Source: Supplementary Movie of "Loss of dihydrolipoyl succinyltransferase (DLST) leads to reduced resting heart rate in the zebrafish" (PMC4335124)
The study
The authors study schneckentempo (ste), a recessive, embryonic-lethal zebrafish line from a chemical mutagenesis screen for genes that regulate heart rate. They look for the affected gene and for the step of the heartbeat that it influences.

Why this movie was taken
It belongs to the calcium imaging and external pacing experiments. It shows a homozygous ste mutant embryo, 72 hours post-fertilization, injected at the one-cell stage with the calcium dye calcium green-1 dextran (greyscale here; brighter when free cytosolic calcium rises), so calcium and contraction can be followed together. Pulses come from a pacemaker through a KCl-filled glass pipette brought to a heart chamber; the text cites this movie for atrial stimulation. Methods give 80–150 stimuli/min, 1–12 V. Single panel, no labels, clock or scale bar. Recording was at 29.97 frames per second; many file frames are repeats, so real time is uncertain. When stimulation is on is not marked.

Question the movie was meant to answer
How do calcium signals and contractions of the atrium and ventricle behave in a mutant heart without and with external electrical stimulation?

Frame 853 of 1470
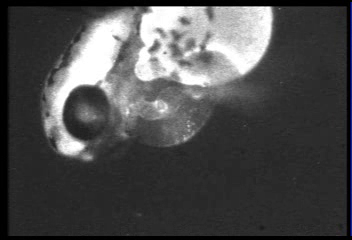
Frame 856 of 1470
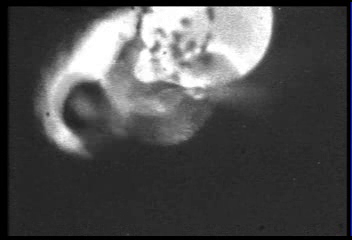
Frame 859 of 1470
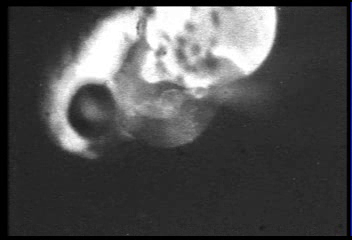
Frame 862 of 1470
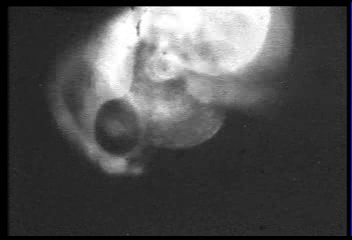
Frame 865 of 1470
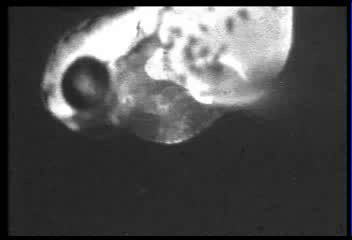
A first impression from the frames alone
A long pause, then intervals that shorten back to baseline, when the fast rhythm stops. Seen: the first clear beat comes about 73 file frames after the last fast one (bright ring at frame 923). The next intervals are about 56 and 51 frames, against 50-54 in the slow phases. The notes left open a beat hidden by the body movement. Frames 865, 871 and 874 make that unlikely, because the heart looks relaxed there and a ventricular beat takes many frames to finish, so a complete hidden beat would have little room. A non-conducted atrial activation could still hide. Established: rapid driving can transiently suppress a pacemaker, which then speeds up again over the next beats. Inference: the 73-56-51 series is such a recovery, and it tests the pacemaker more directly than the resting rate does.

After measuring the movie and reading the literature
Heart pauses briefly when fast rhythm stops
In one slow-hearted zebrafish mutant, the single time the fast driven rhythm ended, the heart's own beat returned after a pause about 40% longer than its resting interval and was regular again two intervals later, as natural pacemakers often do after being driven fast.

The mutant heart beats slowly, is driven at about twice that rate, then returns to its own rhythm. This happens once, in one embryo, with a body movement at the switch and no stimulus marker, so the pause can be measured but its cause cannot be tested here.

The pause is real. Atrial calcium rises give a resting interval of 51.5 ± 1.1 file frames and a driven interval of 24.8 ± 0.5. After the last fast beat the intervals are 72.8, 56.5, 50.3 and 53.0. Three heart regions and three thresholds agree, 9 of 9, and no baseline interval of 17 reaches the second value. The pause is 1.41 resting intervals; rhythm is normal from the third.

Could a beat hide in the movement? Frames 865 and 871 match a resting heart, as do all frames read from 874 to 913. The same test called 14 of 14 deliberately displaced and blurred beating frames active, and 0 of 10 resting ones, though it used beats included in the templates. Evidence against: frames 862 and 868 are too blurred to judge and lean active; atrial brightness at 865 is slightly raised; and Fig. 6a shows a small extra atrial peak in the movement. A normal beat is very unlikely; a weak or local activation is not excluded. Such an event near frame 863 would make the pause a plain reset, but would not explain the long second interval.

Overdrive suppression is the simplest account, by inference: the atrium is silent, the delay exceeds likely travel time, and recovery is graded. Stretch or electrode effects of the movement remain possible. Startle slowing is less likely, since vagal control in zebrafish is reported only from 5 days.

The paper never mentions the pause, but Fig. 6a plots evidently the same recording, giving about 60 file frames per second: rest about 0.86 s, pause about 1.21 s. The tall spike at 13.1 s there coincides with the movement and partly masks the pause.

The claim that the pause tests the pacemaker better than resting rate is not supported. Post-pacing recovery is a standard test and a pause occurs in healthy animals too (PMC9642998; PMC4149194; PMC4332283). Without a wild-type value, 1.41 shows nothing specific to the mutation. I found no published recovery time in zebrafish embryos in limited searches, so this is a small example of known physiology. The needed experiment is clean pacing stopped without movement, in mutants and siblings, with recovery normalised to rest.

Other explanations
1. Mechanical or electrode effect of the movement: inflow stretch, current or KCl from the pipette (about 15%). For: simultaneous. Against: rhythm regular within two intervals; no direct test.
2. Startle or shock-evoked slowing (about 12%). For: whole-body movement; zebrafish larvae show about 2 s of shock-evoked bradycardia (Mann et al. 2010, cited in PMC13200724). Against: the same paper puts the earliest zebrafish vagal control at 5 dpf, and this embryo is 3 dpf.
3. Reset by a hidden atrial activation near frame 863, which would make the pause exactly one resting interval (about 9%). For: 914.6 - 51.5 = 863, inside the movement; an extra small blue peak in Fig. 6a; atrial brightness at 865 slightly raised. Against: 865 and 871 match a resting heart, the Fig. 6a peak coincides with the movement spike, and the long second interval is unexplained.
4. Misreading, or dropped or spliced frames (about 4%). Against: three regions and three thresholds agree, and Fig. 6a has the same intervals.

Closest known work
PMC4335124 (opened; source): same trace plotted, pause not discussed.
Nearest paper with the same measurement: PMC9642998 (opened passages; Dnajb6): recovery time after pacing, prolonged in mutant mice with wild-type controls. Same test; different animal and age, with controls.
PMC4149194 (opened passages; diabetic mice): recovery 139 vs 170 ms after 15 s of atrial pacing; same kind of pause in healthy and diseased animals.
PMC4332283 (opened passages): post-pacing prolongation is the normal response in guinea pig ventricle.
PMC12643975 (opened passages): laser-paced zebrafish return to intrinsic rhythm 'within seconds'; closest in organism, no recovery interval in the passages read.
PMC8919049 (opened passages): zebrafish pauses after drug block, not after pacing.
PMC4224508 (opened passages): model node protected from overdrive in fibrillation.
PMC9456763 (opened; no matching passages). PMC13200724 (opened passages): timing of vagal control.
Left as new: one number for post-pacing recovery in one zebrafish dlst mutant embryo, from a trace already in print.

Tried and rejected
Conducted hidden beat: rejected by phase matching with a positive control. Normal-sized non-conducted atrial beat: disfavoured by frames 865 and 871, but not a weak one. AV block: disfavoured, atrium silent too. Threshold and sampling error: 9 of 9 measurements agree. Whole-frame registration was dropped because the fixed frame border dominates it. The small twitch near frame 823 falls during pacing, so it cannot test movement-evoked slowing. Nine literature searches, eight on pacing and recovery, found no zebrafish embryo recovery time; titles and abstracts only.

